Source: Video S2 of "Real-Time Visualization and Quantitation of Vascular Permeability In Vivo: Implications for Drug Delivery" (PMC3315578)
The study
The authors grow human tumors on the chorioallantoic membrane (CAM), a thin vascular membrane, of shell-less chick embryos, inject fluorescent tracers into the blood, and film them to measure vascular permeability.

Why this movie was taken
It compares two co-injected tracers in a CAM bearing a HEp3 (human epidermoid carcinoma) tumor; no permeability drug is mentioned. Green is 2000 kDa FITC-dextran, chosen to mark the vessel framework; red is 158 kDa TRITC-dextran, about antibody size, chosen to report permeability. HEp3 cells in the study can carry GFP; whether these do is not stated. Layout, inferred from the frames and Video S1: green left, red right; raw images on top, normalized images below (first image subtracted, so black at time 0). Upright epifluorescence, stitched fields, maximum projections. The clock runs 00:00:00 to 03:00:00 (hours); time 0 is 5 min after injection. Five frames; their spacing is not stated. No scale bar; tumors in the study were 3-8 mm across.

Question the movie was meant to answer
Where and when, if at all, does each dextran leave the vessels in and around the tumor, and do the two sizes differ?

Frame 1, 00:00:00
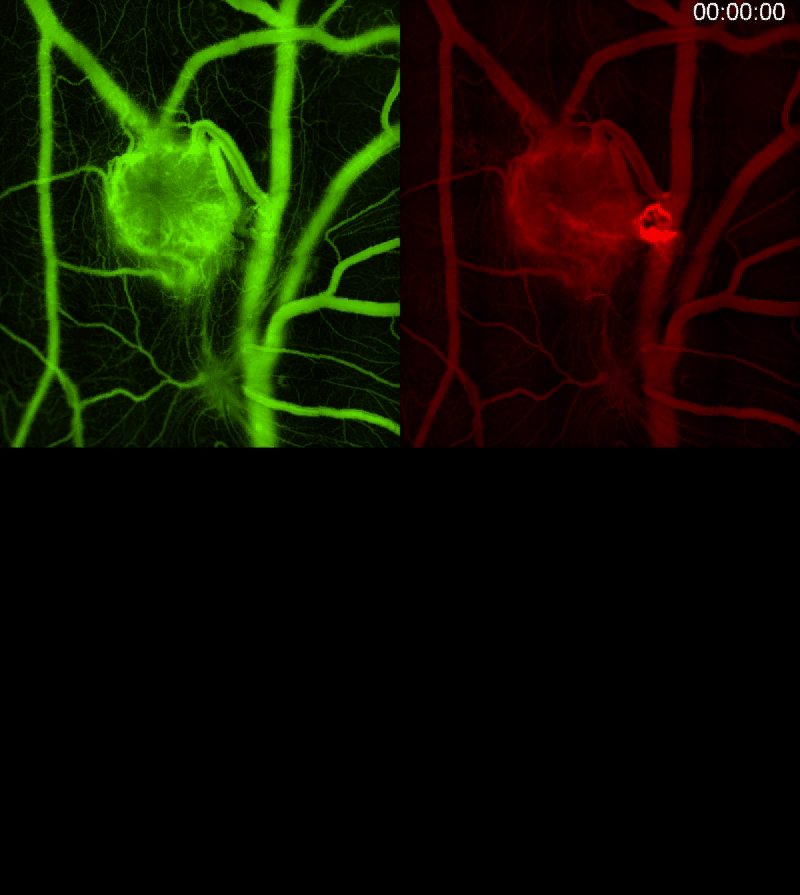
The chick chorioallantoic membrane is a gas-exchange organ: large arteries and veins feed a dense capillary sheet whose endothelium normally holds plasma macromolecules in. Here it hosts a HEp3 tumor that has tapped this circulation. Several large vessels converge on the nodule, including a looping pair at its margin, and fine vessels run inward from a densely vascular rim toward a dimmer centre, which may be less perfused or simply thicker. Tumor endothelium is often leaky in other work, commonly through VEGF signalling and loosened junctions. Two co-circulating dextrans test how large a molecule can pass that barrier.

Five minutes after injection, both tracers have reached the host and tumor vessels; the trunks and branches are sharply outlined against mostly dark stroma, so the host barrier looks largely intact. The nodule already has a diffuse glow with both dextrans. That could be early leakage, overlapping out-of-focus vessels or, in the FITC channel, GFP in tumor cells. An intense ragged patch between tumor and trunk appears only with the 158 kDa dextran; it might be a local leak, spilled tracer or autofluorescent debris. A smaller focus with radiating vessels lies beyond the tumor, its identity uncertain. Subtraction makes this state the zero, so only later changes can reveal continuing leakage.

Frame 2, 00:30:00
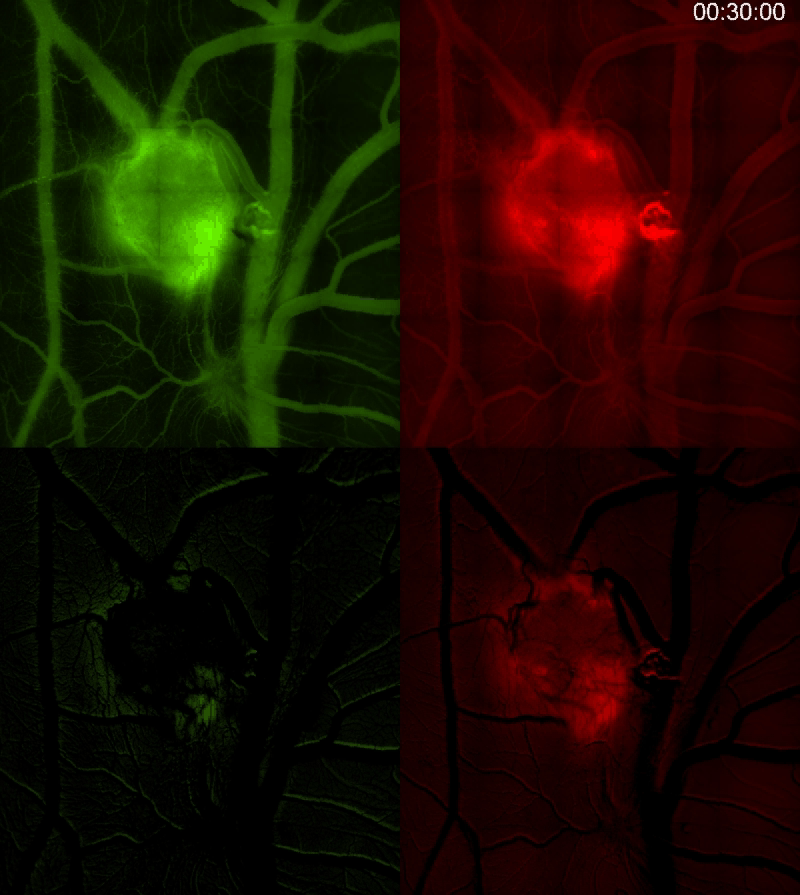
The tumor's vessels are now leaking, and the barrier is letting through far more of the smaller tracer. In the subtracted image, 158 kDa dextran has built up through most of the nodule, most strongly along the margin and in the lobe farthest from the converging vessels, with a soft halo reaching into adjacent stroma. Vessels show as dark lines within this gain, so the new signal is mainly extravascular.

The plasma is losing both tracers at the same time: the contrast of the host trunks against their surroundings has dropped by about 60% for each dextran, probably through clearance elsewhere in the embryo as well as leak. Against that fall, the 2000 kDa dextran gains in the same lobe and in a faint crescent of stroma beside one margin. Steady GFP could not add signal there, so some FITC tracer has probably escaped, through a few wide gaps or as smaller labelled chains in the preparation. The rest of the nodule's FITC glow holds nearly level while the trunks dim, so part of it is probably outside flowing plasma. Thin bright edges on host vessels in the subtracted FITC view come from a slight tissue shift, not leak.

Host stroma gains a faint, even 158 kDa haze, from slow capillary leak or background. The radiating focus gains little. The ragged patch now shows in FITC too but does not spread, making an active leak there less likely. Faint FITC beads are appearing along small vessels beside the tumor and near the focus.

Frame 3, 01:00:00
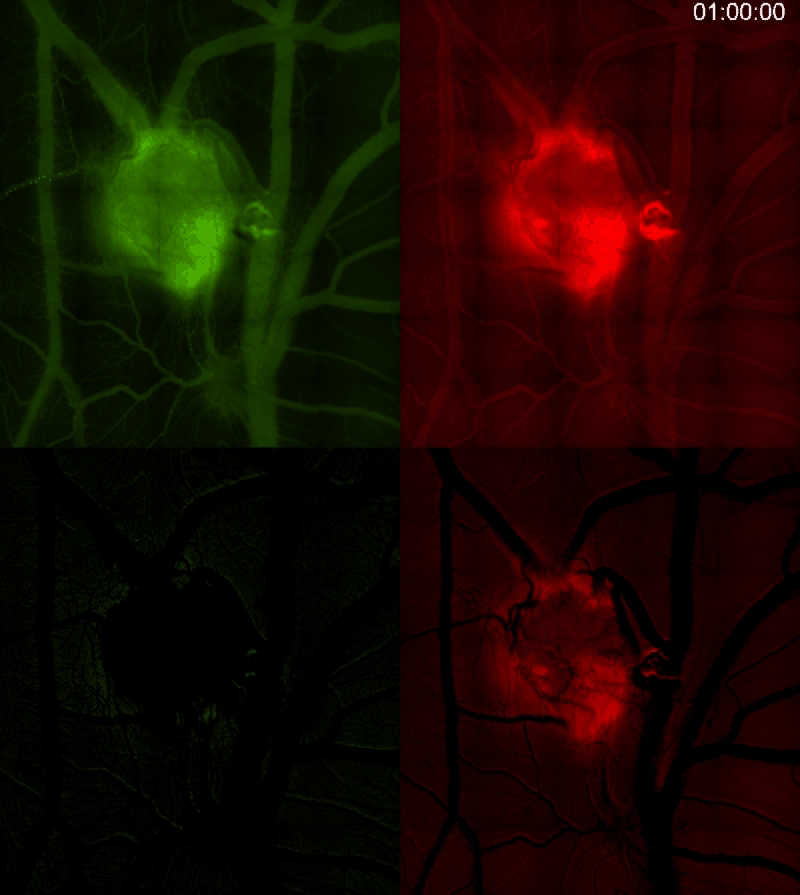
The tumor vessels keep leaking 158 kDa dextran, more slowly than before, and the buildup is becoming more uneven. The tracer gains further in the lobe farthest from the converging vessels and along the margin, while the centre does not gain and its fine vessels stand out as dark branches against the tissue signal. The leak may be favoured at the edge because interstitial pressure is lower there; models of solid tumors predict most filtration at the periphery and little in the centre (PMC3108959). Denser or better-perfused vessels at the rim could also do it. The host trunks fade in the raw TRITC view as the tissue gains, which fits tracer leaving plasma, though clearance or bleaching could contribute.

The 2000 kDa dextran shows no matching buildup. Host trunks lose about half their remaining FITC contrast, the nodule's glow falls by roughly a quarter, and the lobe's subtracted gain nearly vanishes, although the crescent in the adjacent stroma keeps more than half of its gain. The bright FITC structures of the ragged patch hold their local contrast, so general bleaching or display scaling is unlikely to explain the trunks' loss; plasma clearance fits better. Why the lobe's early FITC gain fades is unclear: smaller chains may drain away, or the dye may dim in tissue. The FITC beads beside the tumor now stand out, mostly at the places they held earlier, so they are not freely moving with the blood.

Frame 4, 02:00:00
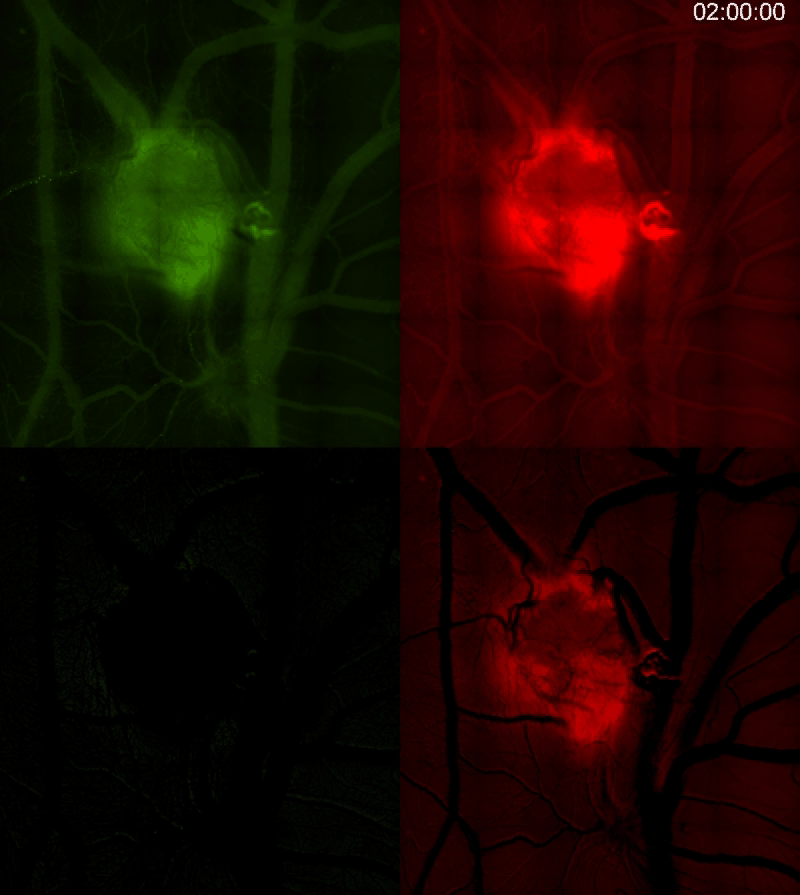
The tumor keeps accumulating 158 kDa dextran over this hour. Outside the brightest region, the subtracted gain in the nodule and its halo rises by roughly 30%, with the margin, the adjacent stroma and now the centre all brighter. The lobe farthest from the converging vessels looks level only because its raw signal has reached the top of the display range, so its true gain is hidden. The centre, which lagged before, is probably filling both from its own vessels and by tracer spreading inward through the interstitium, while the halo grows outward from the margin. The gain per hour is well below that of the first half hour, as expected when plasma tracer has fallen. The host stroma's even haze rises slightly with no local hotspots, so the strong leak remains confined to the tumor and its border.

The 2000 kDa dextran behaves differently. Its signal keeps dimming in trunks and nodule, and only a weak remnant of the early crescent persists in the stroma beside the tumor. Fine tumor vessels appear as dark lines against the lobe's remaining glow, so that glow includes signal outside the vessels. Early-trapped dextran fits best, since steady GFP would not have risen and then fallen, though some GFP beneath it cannot be excluded.

The FITC beads still line the same small vessels, favouring stuck aggregates or wall-associated cells that took up tracer over freely moving cells.

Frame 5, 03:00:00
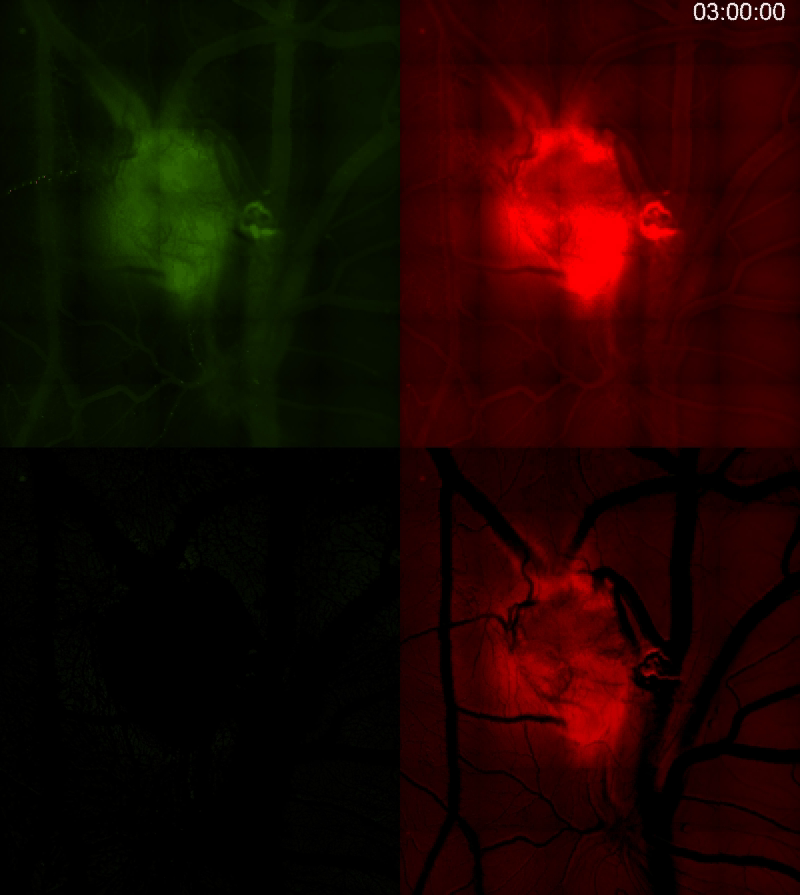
The tumor is still gaining 158 kDa dextran at three hours, with no plateau. Outside the saturated lobe the gain in nodule and halo rises by about another 20% over this hour. The strongest change is in the stroma just beyond the lobe, where the halo brightens and widens, and the centre fills further. Tracer may still be crossing the vessel walls, spreading outward from the lobe, or both; the lobe's own signal is clipped at the top of the display, so its balance cannot be read. Host trunks now barely stand out from the stroma in the raw TRITC view, partly because plasma tracer has fallen and partly because the tissue around them carries signal. What has leaked stays in place, as expected if a molecule this large drains slowly from tumor interstitium. The host haze rises only slightly.

The 2000 kDa dextran also keeps fading from host vessels, and its early gain in the stroma beside the tumor is nearly gone. Leakage into the imaged tissue cannot explain its loss. The two tracers have faded from the trunks to a similar degree despite their sizes, while fixed FITC beads and the ragged patch remain bright, so clearance from the circulation is more likely than bleaching. The nodule's FITC glow fades less than the trunks, with more fine vessels silhouetted against it, strengthening the case for an extravascular component such as early-trapped dextran. Subtraction hides any small leak beneath this overall dimming, so the size difference is strong, but complete retention is not supported.

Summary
The chick CAM's endothelium normally holds plasma macromolecules in, while the vessels of the HEp3 tumor it feeds form a leakier barrier. At time 0 both dextrans fill the trunks and fine tumor vessels, and the nodule already glows diffusely. By 00:30 the 158 kDa dextran has built up outside the vessels through most of the tumor, strongest in the lobe farthest from the converging vessels and along the margin. This first half hour brings the fastest gain. By 01:00 the gain is more uneven, with the centre lagging. From 01:00 to 03:00 the tumor keeps gaining more slowly: the margin, halo and centre all brighten, and the halo widens beyond the lobe. The lobe itself seems to level off only because its signal reaches the top of the display range.

The 2000 kDa dextran gains early in the lobe and a marginal crescent, then fades everywhere. Both tracers fade from the host trunks to a similar degree, which suggests a shared loss such as clearance. Host stroma gains only an even 158 kDa haze.

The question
The movie answers partly: clearly for the smaller dextran and for the size difference, less so for the larger one. The 158 kDa dextran leaves the tumor vessels, mainly in the lobe and margin, with a halo in adjacent stroma; this is plain at 00:30 and still increasing at 03:00, with no true plateau shown. Any host leak is faint and diffuse. In the study's tumor-free PBS movie the stroma does not brighten over three hours, so the haze may be a real slow leak, though imaging settings may differ and stitched-field brightness varies.

The 2000 kDa dextran probably escapes a little in the first 30 minutes, in the lobe and in stroma beside the margin, but shows no sustained buildup: the lobe's gain has nearly vanished by 01:00 and the crescent's by 03:00. Steady GFP cannot explain that rise and fall; smaller labelled chains in the preparation might. Leakage in the first five minutes is subtracted away, and overall dimming masks small late escape. Absolute permeability cannot be read from these frames.

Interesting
The lobe and margin outgain the tumor centre from 00:30, and the centre gains mainly after 01:00. This could mean leakier endothelium, better perfusion or lower interstitial pressure at the edge, as tumor models predict (PMC3108959), followed by slow entry or inward spread; tissue thickness may contribute. I am confident of the pattern, not the cause. Testing: map blood flow and pressure, stain VEGF and junction proteins, and image in depth below saturation.

The radiating focus beyond the tumor has many converging vessels but no excess 158 kDa gain over ordinary stroma. It might be a vessel-recruiting site with a near-normal barrier, perhaps a small tumor deposit or a healing injury. Fading plasma signal in its dense vessels could hide a modest leak, so I am unsure of both its barrier and its identity. Testing: section it and stain for human cells, pericytes and junctions.

FITC-bright beads line a small vessel beside the tumor, and others dot fine vessels on the side of the radiating focus, faintly from 00:30; most of those beside the tumor keep their places to 03:00. FITC points also appear over time in the study's MDA-MB435 tumor movie. They could be phagocytes or endothelial cells that took up dextran, or stuck aggregates. Persistence is clear, identity is a guess. Testing: fast imaging with endothelial and leukocyte labels, and a filtered-tracer control.

